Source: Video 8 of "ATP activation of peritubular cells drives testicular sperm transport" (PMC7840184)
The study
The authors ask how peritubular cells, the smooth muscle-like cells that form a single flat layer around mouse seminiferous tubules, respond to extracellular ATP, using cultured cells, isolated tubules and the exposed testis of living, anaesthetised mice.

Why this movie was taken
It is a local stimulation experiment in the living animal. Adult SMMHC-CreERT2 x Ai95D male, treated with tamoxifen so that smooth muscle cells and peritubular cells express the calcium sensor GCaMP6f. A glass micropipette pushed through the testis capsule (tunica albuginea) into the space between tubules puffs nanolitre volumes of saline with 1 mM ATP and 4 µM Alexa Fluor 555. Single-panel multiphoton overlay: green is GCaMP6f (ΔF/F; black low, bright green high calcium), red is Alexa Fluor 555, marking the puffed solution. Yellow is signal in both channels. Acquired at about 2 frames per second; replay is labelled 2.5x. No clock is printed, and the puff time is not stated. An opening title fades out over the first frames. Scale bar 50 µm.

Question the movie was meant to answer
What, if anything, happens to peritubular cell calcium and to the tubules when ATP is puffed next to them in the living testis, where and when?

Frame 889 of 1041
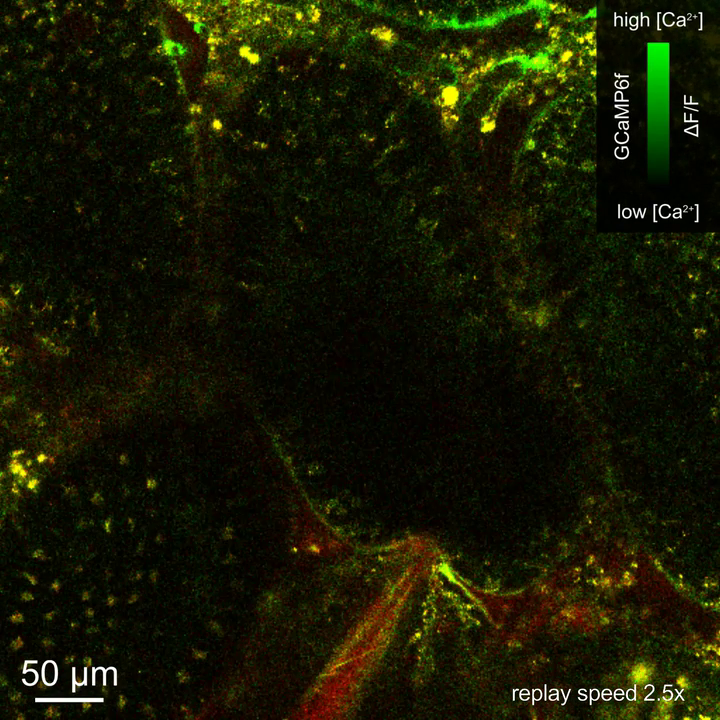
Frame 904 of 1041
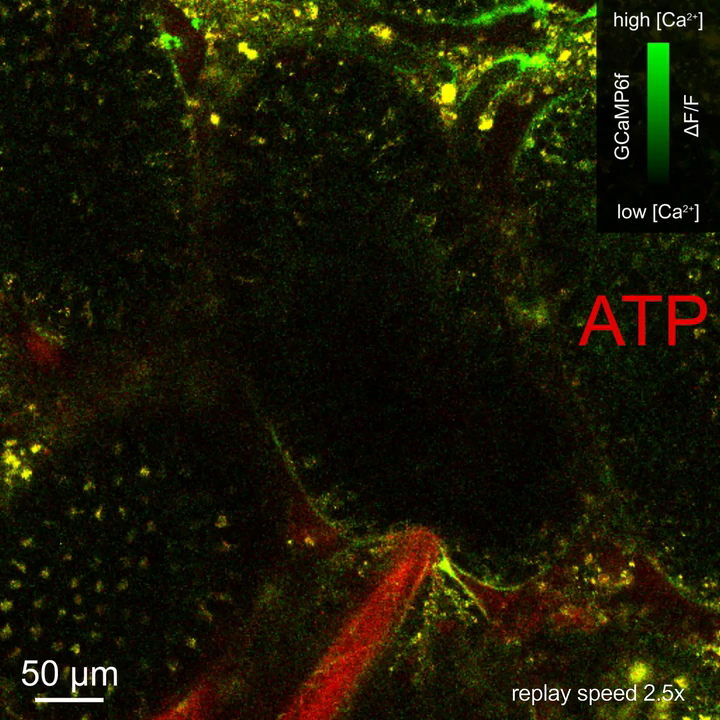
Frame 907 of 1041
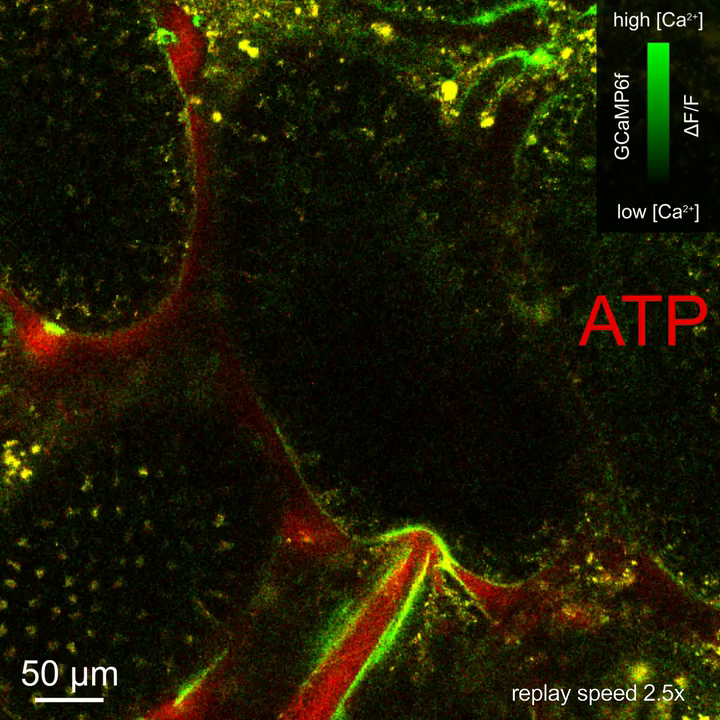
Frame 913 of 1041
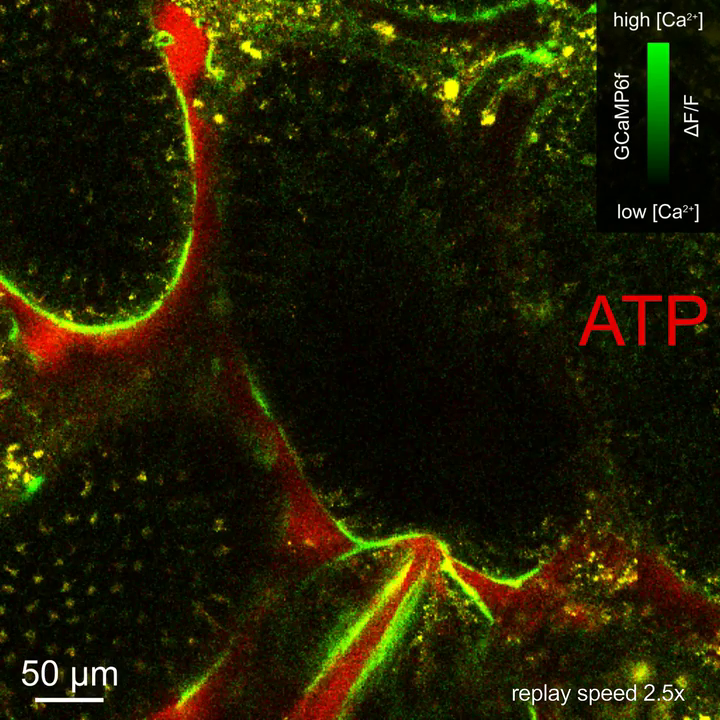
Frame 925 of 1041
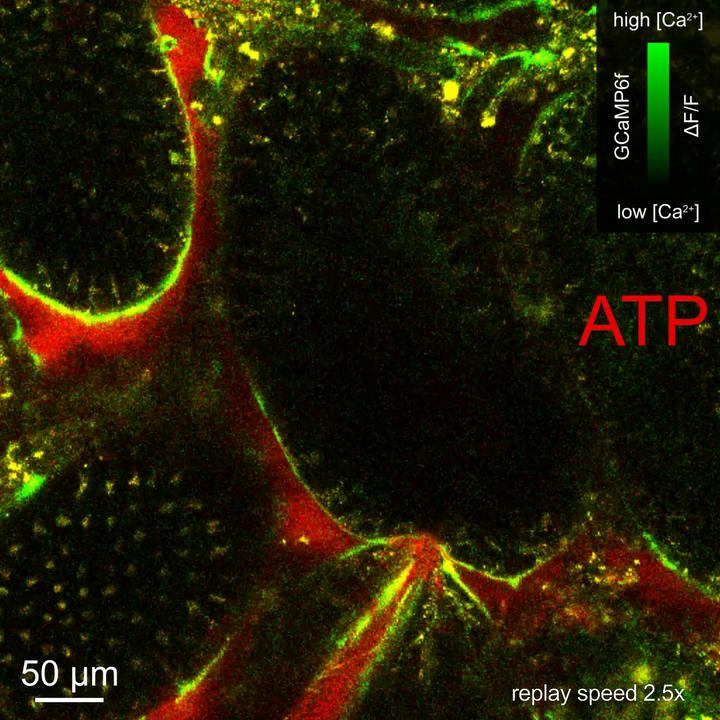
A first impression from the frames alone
A wall fires and draws in before the puff, and its calcium stays high longer than the ATP-evoked signal. Seen: the band is absent at 831, lit at 861 and 889, and shifts away from tubule 2, opening a dark gap. All this precedes the first dye movement at 904. Parts of it are still lit at about 925-946, whereas tubule 1's ATP-evoked band peaks at 913-925 and is mostly a thin rim by 946-979. Inference: this is probably another tubule's peritubular layer contracting without puffed ATP, and its longer calcium rise suggests a different trigger or release mode (pacemaking, endogenous ATP or another agonist). A vessel or cells at the testis capsule are not excluded.

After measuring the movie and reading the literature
A neighbouring tubule probably contracts spontaneously before the puff
About 4.5 seconds before ATP reached the tissue, one wall at the edge of the picture, probably that of an unlabelled neighbouring tubule, lit up with calcium and pulled inwards, as in the spontaneous contractions the paper already describes; its calcium was not shown to last longer than the ATP-evoked signal.

What cannot be tested comes first. With one plane, one event and no blockers, this movie cannot prove which structure fired or what triggered it, and cannot compare spontaneous with ATP-evoked duration in one tubule.

Peritubular cells form the contractile wall of the seminiferous tubule. Here ATP is puffed beside labelled tubules in a living mouse. The first reader saw a wall at the top edge fire first, draw in, and keep its calcium high longer than the ATP-evoked signal.

The early firing is real, in 1 of 5 visible walls. A dim curved rim doubles in brightness within one 0.5 s image, 4.5 s before the first dye movement, about twenty times the usual step. The inward movement is real too: about 17 µm before dye, while surrounding patches shift under 2 px. Later displacement is partly passive. Walls nearer the pipette show no comparable pre-dye rise, though the same test detects their later responses.

The longer calcium is not confirmed. Averaged along the rim it stays above half for about 5 s, as does tubule 1; after dye correction both give 4 s with wide error. Saturation in tubule 1 limits this, and one bright rim segment lasts 6 s. Some light at 923-945 is a separate spot that fires 2 s after the dye.

The best reading is a spontaneous contraction of a fifth tubule, about 0.85. The rim borders a dotted interior like the labelled tubules and retracts into it; tubule identity and spontaneity are inferred. In Video 6, 1 of 4 tubules lights along its rim in one image without a puff while the other three stay flat, though more briefly than here. Against this reading, red rises slightly at the band before the puff. Moving yellow tissue probably explains it, because red is flat at the pipette tip, but a leak or earlier puff is not fully excluded; nor is a vessel.

The phenomenon is already in the source paper: spontaneous, unsynchronised calcium with contraction in essentially all tubules, plotted in Figure 7B and its supplement. Only this occurrence is unmentioned in what I read; Figure 7F keeps an unlabelled fragment of it. Searches found nothing closer.

Its use is as a caution: an ATP trial can overlap spontaneous activity. It does not challenge tubule 1's dye-locked response, and it cannot separate pacemaking from endogenous ATP or another agonist.

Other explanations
1. Vessel or capsule smooth muscle, also labelled: about 0.06. Against: thin rim of a dotted, tubule-like area that retracts into it. Not excluded.

2. ATP leak, earlier puff or pipette pressure as trigger: about 0.06. Against: pre-dye red change is -1.0 at the tip, +1.8 in the tubule 1 gap, +0.1 below tubule 1, -0.5 bottom right, and nearer walls lack a comparable rise; the pipette patch does not move; saline puffs gave 0 of 13 contractions in the paper. For: red rises +7.9 in the band area before the puff. The band area holds yellow structures that move and green that brightens, and red in the opened gap is 28-31 against 33-35 in a nearby window before, so moving tissue is the likelier cause, but this is not proven. Dye is already between tubules at the start. A control-puff series appears to come from this field; its order is unknown.

3. Drift carrying a bright structure into the plane: about 0.03. Against: one-image onset with surrounding drift under 2 px.

4. A longer signal through a different trigger or release mode: unsupported. Average half-widths agree within wide error; one brightest segment is longer. One event of each kind, in different tubules, cannot decide.

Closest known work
Nearest: PMC7840184, the source (opened): same mouse line, same microscope, spontaneous unsynchronised peritubular calcium with contraction in vivo. What is left as new: only that one such event, probably, falls 4.5 s before the ATP puff of Video 8 without being mentioned.

PMC9037061 (review, opened): passages found summarise ATP-evoked contraction and cite early sightings of minute tubule motions; not this event.

PMC3765674 (abstract, opened): isolated tubules with slow, irregular, very fine spontaneous contractions; no calcium, not in vivo.

PMC5780482 (not opened, search result only): ATP receptors in cultured human peritubular cells.

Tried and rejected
The first ridge tracker gave one-image spikes and a left-segment half-width of 0.5 s, so I re-measured along a fixed curve with a 3-image median; x 440-460 stayed unusable (1.0 s) because the window met other structures. The left extension (x 325-400) jumps from 91 to 127 at 855 but keeps rising, to 148 by 897 and 183 by 919. That does not fit a short transient; a bright yellow spot and later dye move into that box, so I did not use it for duration. Drift values for the tubule 1 patch and the strip above the band were dropped because contraction broke the match; whether the dots above the band travel with it was not measured. Video 7 could not test calcium. A late thin rim on tubule 2's upper edge (about 1001-1039) was seen, not pursued.

